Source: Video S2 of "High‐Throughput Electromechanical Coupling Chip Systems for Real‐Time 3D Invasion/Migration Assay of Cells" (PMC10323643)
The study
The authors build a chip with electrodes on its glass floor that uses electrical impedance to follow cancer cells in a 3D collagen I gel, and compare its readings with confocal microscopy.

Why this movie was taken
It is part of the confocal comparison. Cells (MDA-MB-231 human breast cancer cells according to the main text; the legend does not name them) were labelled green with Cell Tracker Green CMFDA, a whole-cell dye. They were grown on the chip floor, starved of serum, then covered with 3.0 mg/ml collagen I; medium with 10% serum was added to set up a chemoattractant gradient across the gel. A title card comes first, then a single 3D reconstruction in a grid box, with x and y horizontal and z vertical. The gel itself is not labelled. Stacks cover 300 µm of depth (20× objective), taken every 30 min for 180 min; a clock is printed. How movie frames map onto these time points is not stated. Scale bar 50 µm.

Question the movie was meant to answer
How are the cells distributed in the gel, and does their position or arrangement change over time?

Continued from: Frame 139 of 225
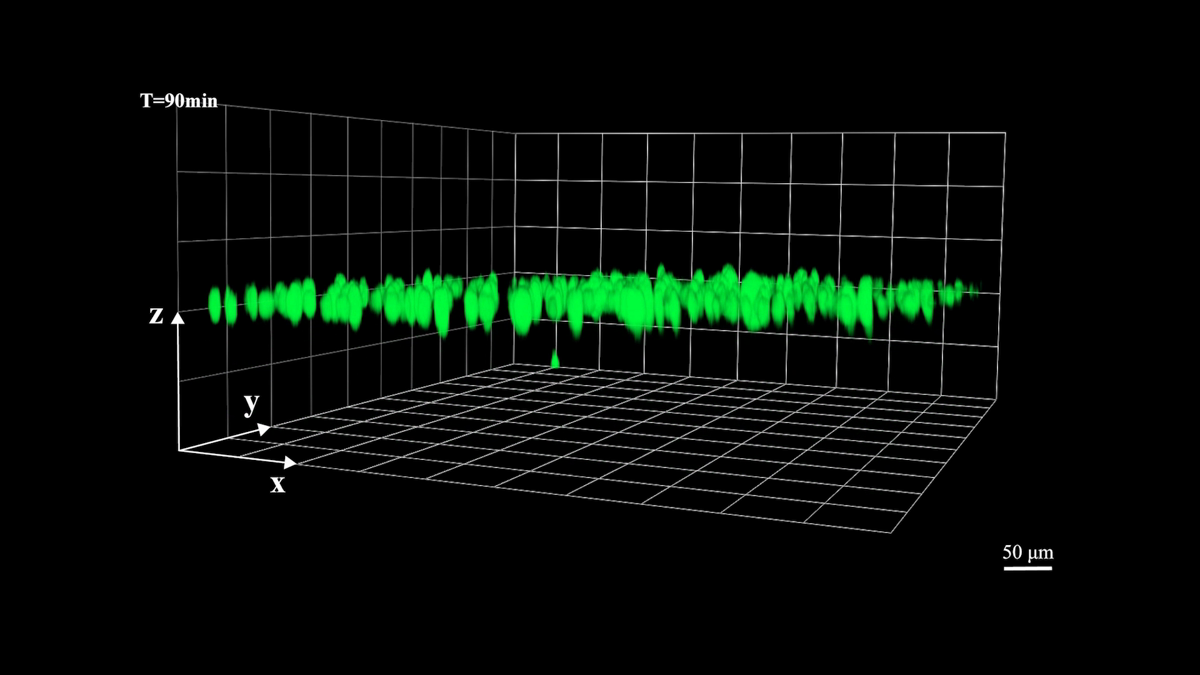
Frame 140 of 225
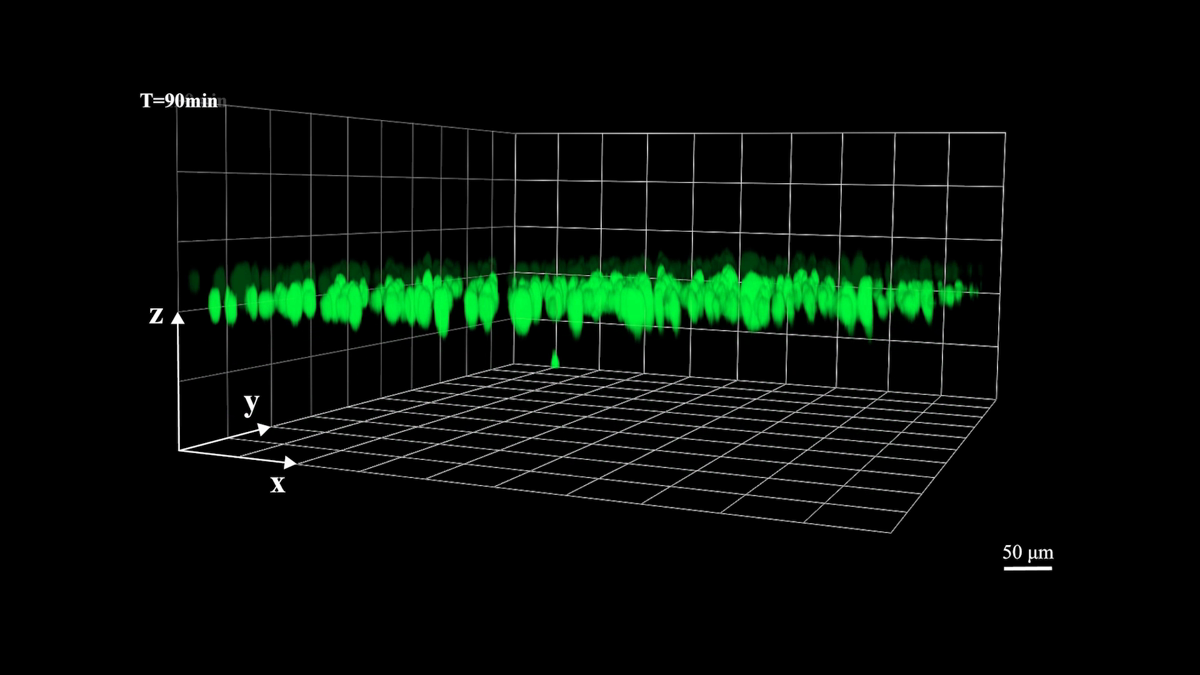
The cancer cells hold their 90 min positions here. The faint layer above them is the next stack, probably 120 min, starting to fade in, so it is not a wave of new invaders.

The incoming stack suggests that the upper edge of the population climbs again, by roughly 20 µm if the box spans 300 µm. If this holds, my reading of a gel that lifts and then settles was premature, since the rise would be stepwise instead of steadily slowing. Uneven lifting, focus error or renewed migration could each do that.

Some tall peaks recur almost directly above their old places, again favouring shared displacement. The low-x edge matches less well: a broad faint body lies beside the pair, and another lies further out. Cells could be rearranging or entering from outside the volume, but a sideways shift or brighter display could also reveal them. The bright layer hides the incoming cells' lower ends, so whole-cell movement cannot yet be separated from elongation.

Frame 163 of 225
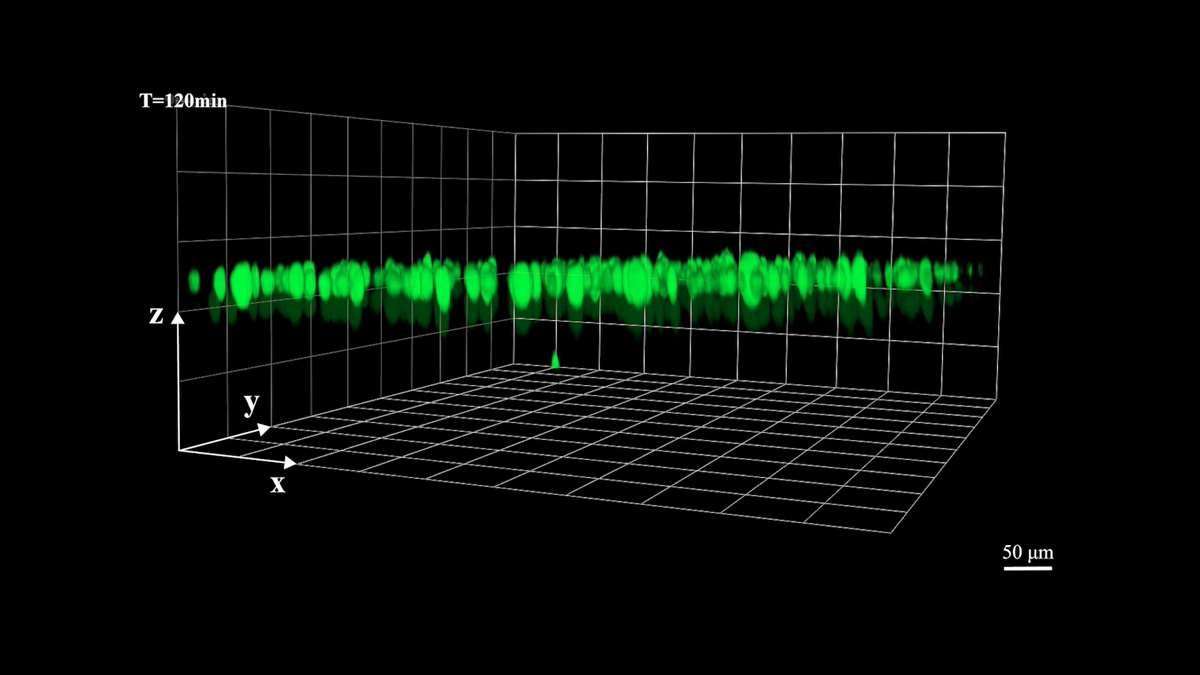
By 120 min the cancer cells have risen again. The bright CMFDA-labelled band sits about 20 µm above the fading 90 min image if the box spans 300 µm. This confirms that my lift-then-settle reading was premature. The gel above still holds no leaders.

A large cell toward the high-x side, and several peaks near it, reappear almost directly above their old places, so most neighbours are still displaced together. At the low-x edge, the former pair now gives way to a small outer body, a second body and a much broader one. Local rearrangement or entry from outside the volume is possible, though a sideways shift could also expose different cells.

The near, lower edge again moves further across the view than the far, upper edge, as perspective alone would produce; in height, both rose by a similar amount, so this is no evidence of rear retraction or rounding. The small body at the floor has not moved, which, if it is a real object, argues against a simple stack shift but not against gel lifting.

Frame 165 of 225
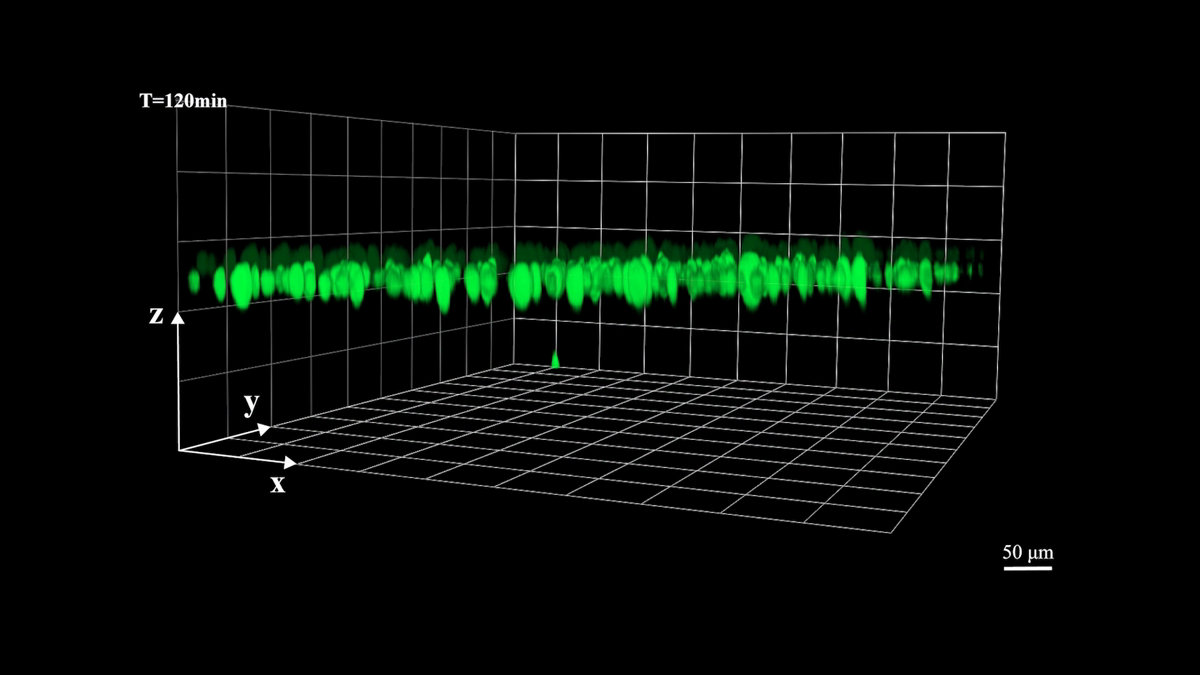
The cancer cells hold their 120 min positions through this interval. The 90 min image clears completely, leaving one CMFDA-labelled layer with empty space above and only the small floor body below. A faint layer then appears over it while the clock is unchanged, so this is the next stack, probably 150 min, fading in, and not cells breaking out ahead.

The incoming stack suggests another rise of roughly 20 µm at the upper edge if the box spans 300 µm, similar to the previous step. The large cell toward the high-x side recurs as a broad, rounded outline almost directly above itself, and the faint upper edge is again fairly even. The population is therefore probably still being displaced as one sheet, as continued gel lifting or tightly coordinated migration could produce. The bright cells hide the new layer's lower ends, so elongation is not excluded. Whether the floor body stays behind again must wait until the 120 min image fades.

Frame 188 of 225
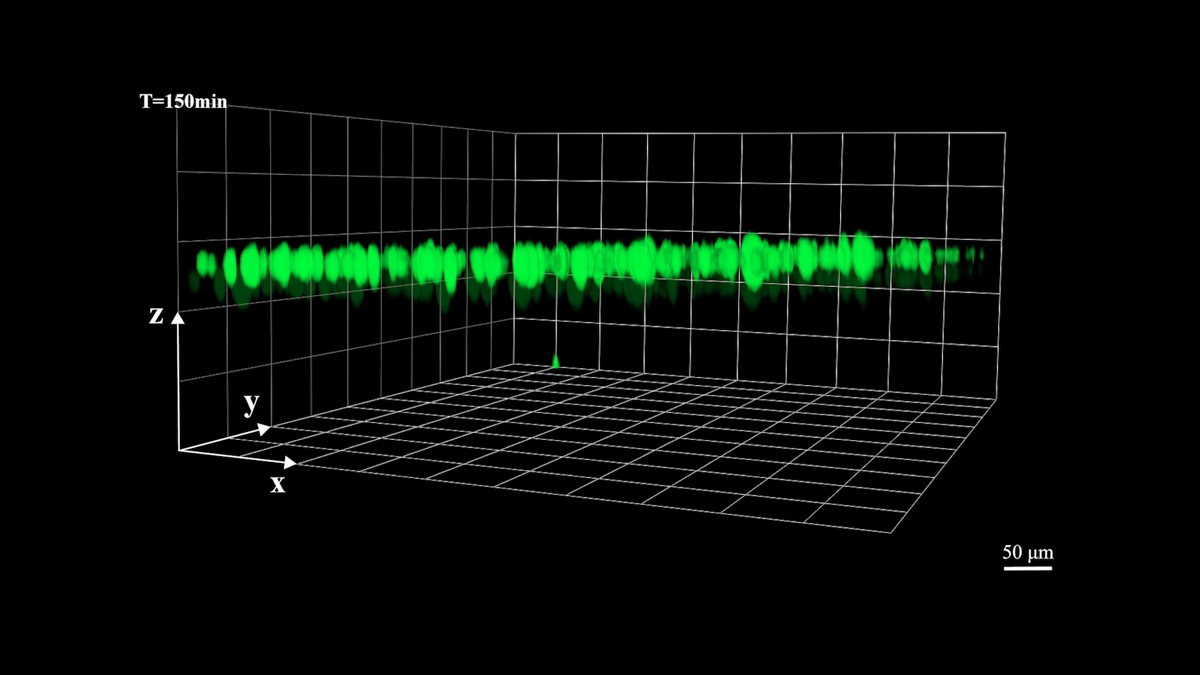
By 150 min the cancer cells have climbed again as one layer. The bright CMFDA-labelled bodies lie about 15–20 µm higher if the box spans 300 µm, while the 120 min image fades below them. Allowing for perspective, their lower ends rose nearly as far as their tops, so whole cell bodies were displaced and elongation alone cannot explain the step. The cells show no clear shortening that would mark rear retraction.

Neighbours again kept their order: the large cell toward the high-x side recurs almost directly above itself, and the low-x group reappears with a small inward offset and a second small body at its outer edge. That weakens my suggestion of local rearrangement there and favours a sideways shift.

The floor body stays behind once more, slightly shorter. If real, it argues against a pure stack shift, leaving gel lifting or tightly coordinated migration; with no leaders above, lifting remains the simpler guess.

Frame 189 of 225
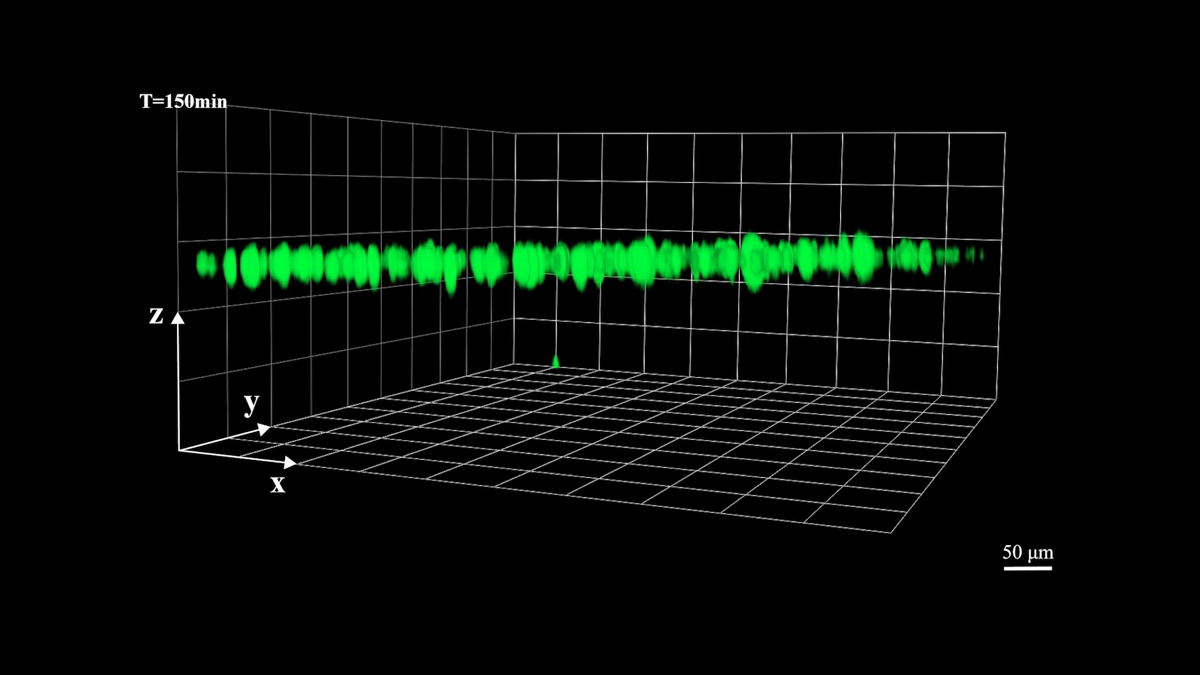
The cancer cells did not move in this interval. The last of the 120 min image has cleared, leaving the 150 min CMFDA-labelled layer alone, near mid-height of the box. No cells trail through the space below it, and none lead into the gel above. The small floor body keeps its full signal, so it belongs to this time point too.

If the box spans 300 µm and its floor marks the glass, the population now sits about 165 µm up after 150 min, averaging around 60 µm per hour. MDA-MB-231 cells in 2 mg/ml collagen have been tracked at only 3–6 µm per hour [PMC6190366], and elongated ones in a chemokine gradient at about 12–18 µm per hour [PMC13345270], and differences in speed and persistence should spread them out with time. Here a few cells reach slightly lower than their neighbours, but the layer remains about one cell body thick. A large rise without spreading suggests shared transport, probably with the gel, more than many cells each migrating up the serum gradient. Unlabelled collagen leaves this unproven.

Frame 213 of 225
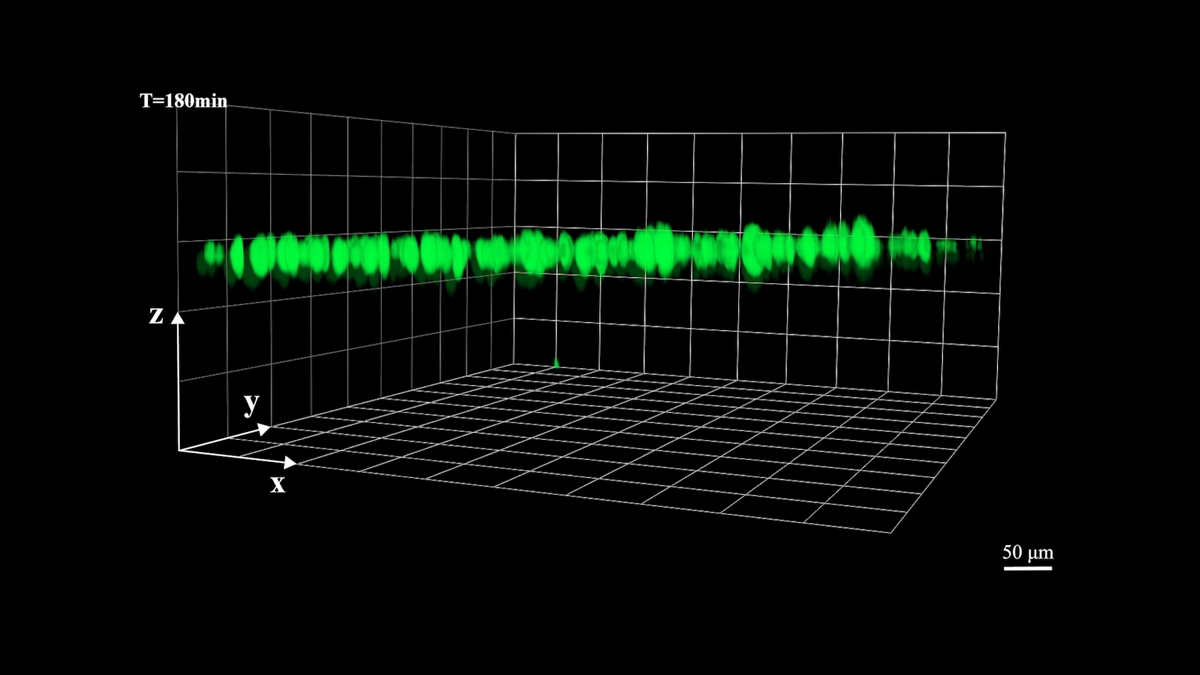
By 180 min the cancer cells have made another shared upward step, a little smaller than the last two: about 10–20 µm if the box spans 300 µm. The bright CMFDA-labelled layer sits just above the fading 150 min image, and the dim fringe below it is that older image, not trailing cells. The lower ends rose with the tops, so this is displacement of whole bodies, not cells reaching upward.

The large cell toward the high-x side and most neighbours keep their order, and the low-x group is again offset slightly inward, still without leaders above. One tall mid-layer group looks broader, so two cells may be spreading or overlapping differently in this view. Shared lifting with the gel still fits better than independent invasion, though coordinated migration is not excluded.

The floor body looks smaller. It could be a dying cell or debris, but being clipped by the stack's lower limit would shrink it too, which makes it a weak fixed reference.

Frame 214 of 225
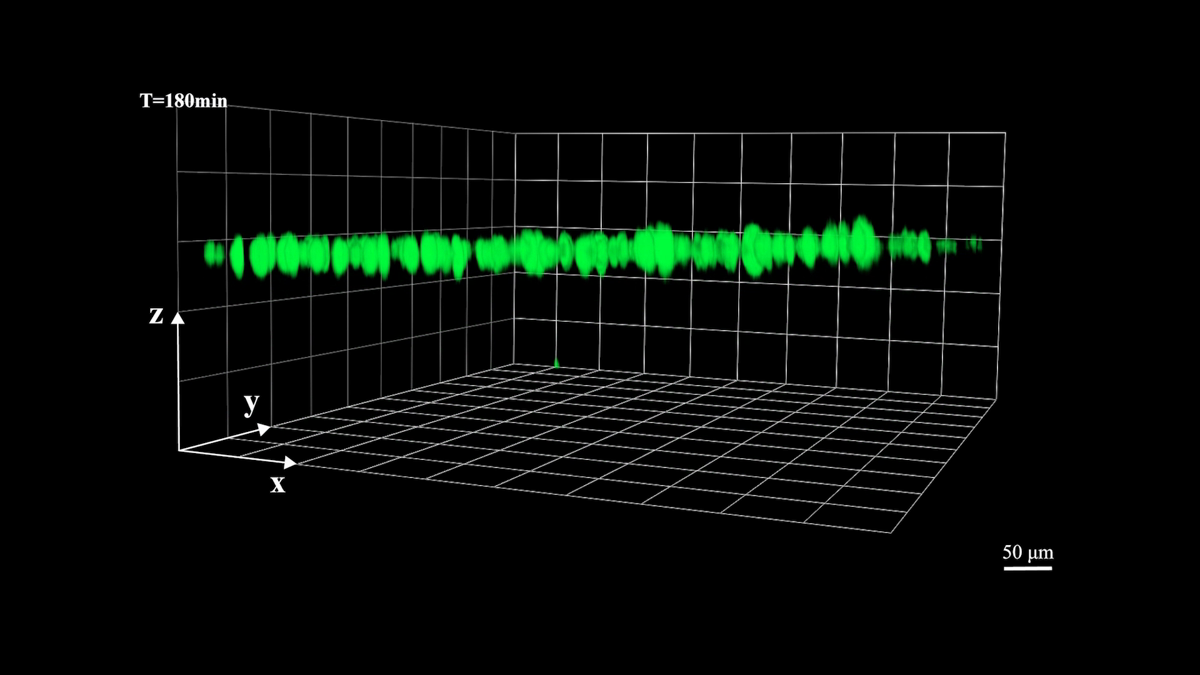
The cancer cells did not move in this interval. The last of the 150 min image has cleared, confirming that the dim fringe was not trailing cells and leaving the final 180 min CMFDA-labelled layer alone. If the box spans 300 µm and its floor marks the glass, the population ends about 175 µm up, with nearly two thirds of that gained in the first hour.

At this height the layer is viewed nearly edge-on, making its depth spread easiest to judge: it is about one cell body thick, even with axial blur, with no leaders and only the tiny floor body below. Position has therefore changed greatly, while arrangement has changed little. The study's companion movie of single planes, apparently another field, agrees: its cell-rich plane is labelled 180 µm at this time, and from one time point to the next about nine in ten cells keep their place in the pattern after a shared sideways drift of a few micrometres. Independent MDA-MB-231 invaders would be expected to disperse, so shared lifting with the gel remains my likelier guess. The movie supports collective displacement, but active collective invasion would need labelled collagen or fixed beads to show cells moving through the matrix.

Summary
Human breast cancer cells, probably MDA-MB-231, start attached beneath a collagen I gel, with serum above as a possible attractant. In other work, such cells invade by gripping fibres, contracting with actomyosin, and squeezing through or digesting the mesh. CMFDA shows only their bodies, so none of that machinery is seen here. At 0 min the cells form a thin, discontinuous layer at the base. If the box spans 300 µm, the layer lies about 75 µm up by 30 min and about 110 µm by 60 min. It gains only about 10 µm more by 90 min, then climbs in further steps of roughly 20, 15–20 and 10 µm, ending about 175 µm up. Throughout, it stays about one cell body thick, many recognisable neighbours keep their order, especially after 60 min, and no leaders enter the upper gel. Its apparent thinning is mostly perspective. One small body is seen at the floor in the 60 min and later stacks. Seven stacks joined by cross-fades show positions, not continuous motion. Shared lifting with the gel is my likelier guess, but coordinated migration remains possible.

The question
The movie answers this partly. It clearly shows distribution: the labelled cells form one layer with empty volume above, first at the base (0 min, frame 51), then progressively higher at 30 min (frame 89), 60 min (frame 114), 90 min (frame 139), 120 min (frame 165), 150 min (frame 189) and 180 min (frame 214). Position changes greatly. Arrangement changes little: the cells do not disperse in depth, though the low-x edge matches less well at 120 min. Between 0 and 30 min the side view is too different to match most cells. The companion movie of single planes, apparently another field, fills this gap: its labelled planes rise through 0, 70, 110, 130, 150, 170 and 180 µm, and at each step about nine in ten cells keep their place after a shared sideways drift of a few micrometres. Neither movie shows whether cells invaded collagen or were carried with it, because the gel is unlabelled. The rise is collective displacement; active collective invasion is unproven.

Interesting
The cells rise without spreading in depth (frames 114, 165, 214), averaging close to 60 µm per hour, against 3–6 µm per hour for MDA-MB-231 cells tracked in 2 mg/ml collagen [PMC6190366]. This could mean gel or layer lifting, or unusually tight and fast coordination. I am confident of the pattern and moderately favour lifting. Beads in the gel and on the glass would separate gel movement, focus drift and migration; serum-free or actomyosin-inhibited controls would test for active, serum-driven movement.

Most of the rise comes early: nearly two thirds is gained by 60 min (frames 51, 89, 114), and later steps are 10–20 µm (frames 139, 163, 189, 214). A slowing rise could reflect a gel swelling or relaxing toward equilibrium, fading cell traction or settling focus. The especially small step to 90 min is not shared by the companion movie, which gives 20 µm there, so I have little confidence in a true pause. Replicates imaged every few minutes with a fixed glass reference would test it.

A small floor body stays behind and shrinks while the layer rises (frames 114, 165, 214). It could be a firmly attached or dying cell, shed debris or an artefact, and clipping at the stack's lower limit could also shrink it. Because it never rises with the layer, it weakly argues against a pure stack shift. My confidence in its identity is low. Nuclear and viability dyes, with stacks extending below the glass, would identify it.

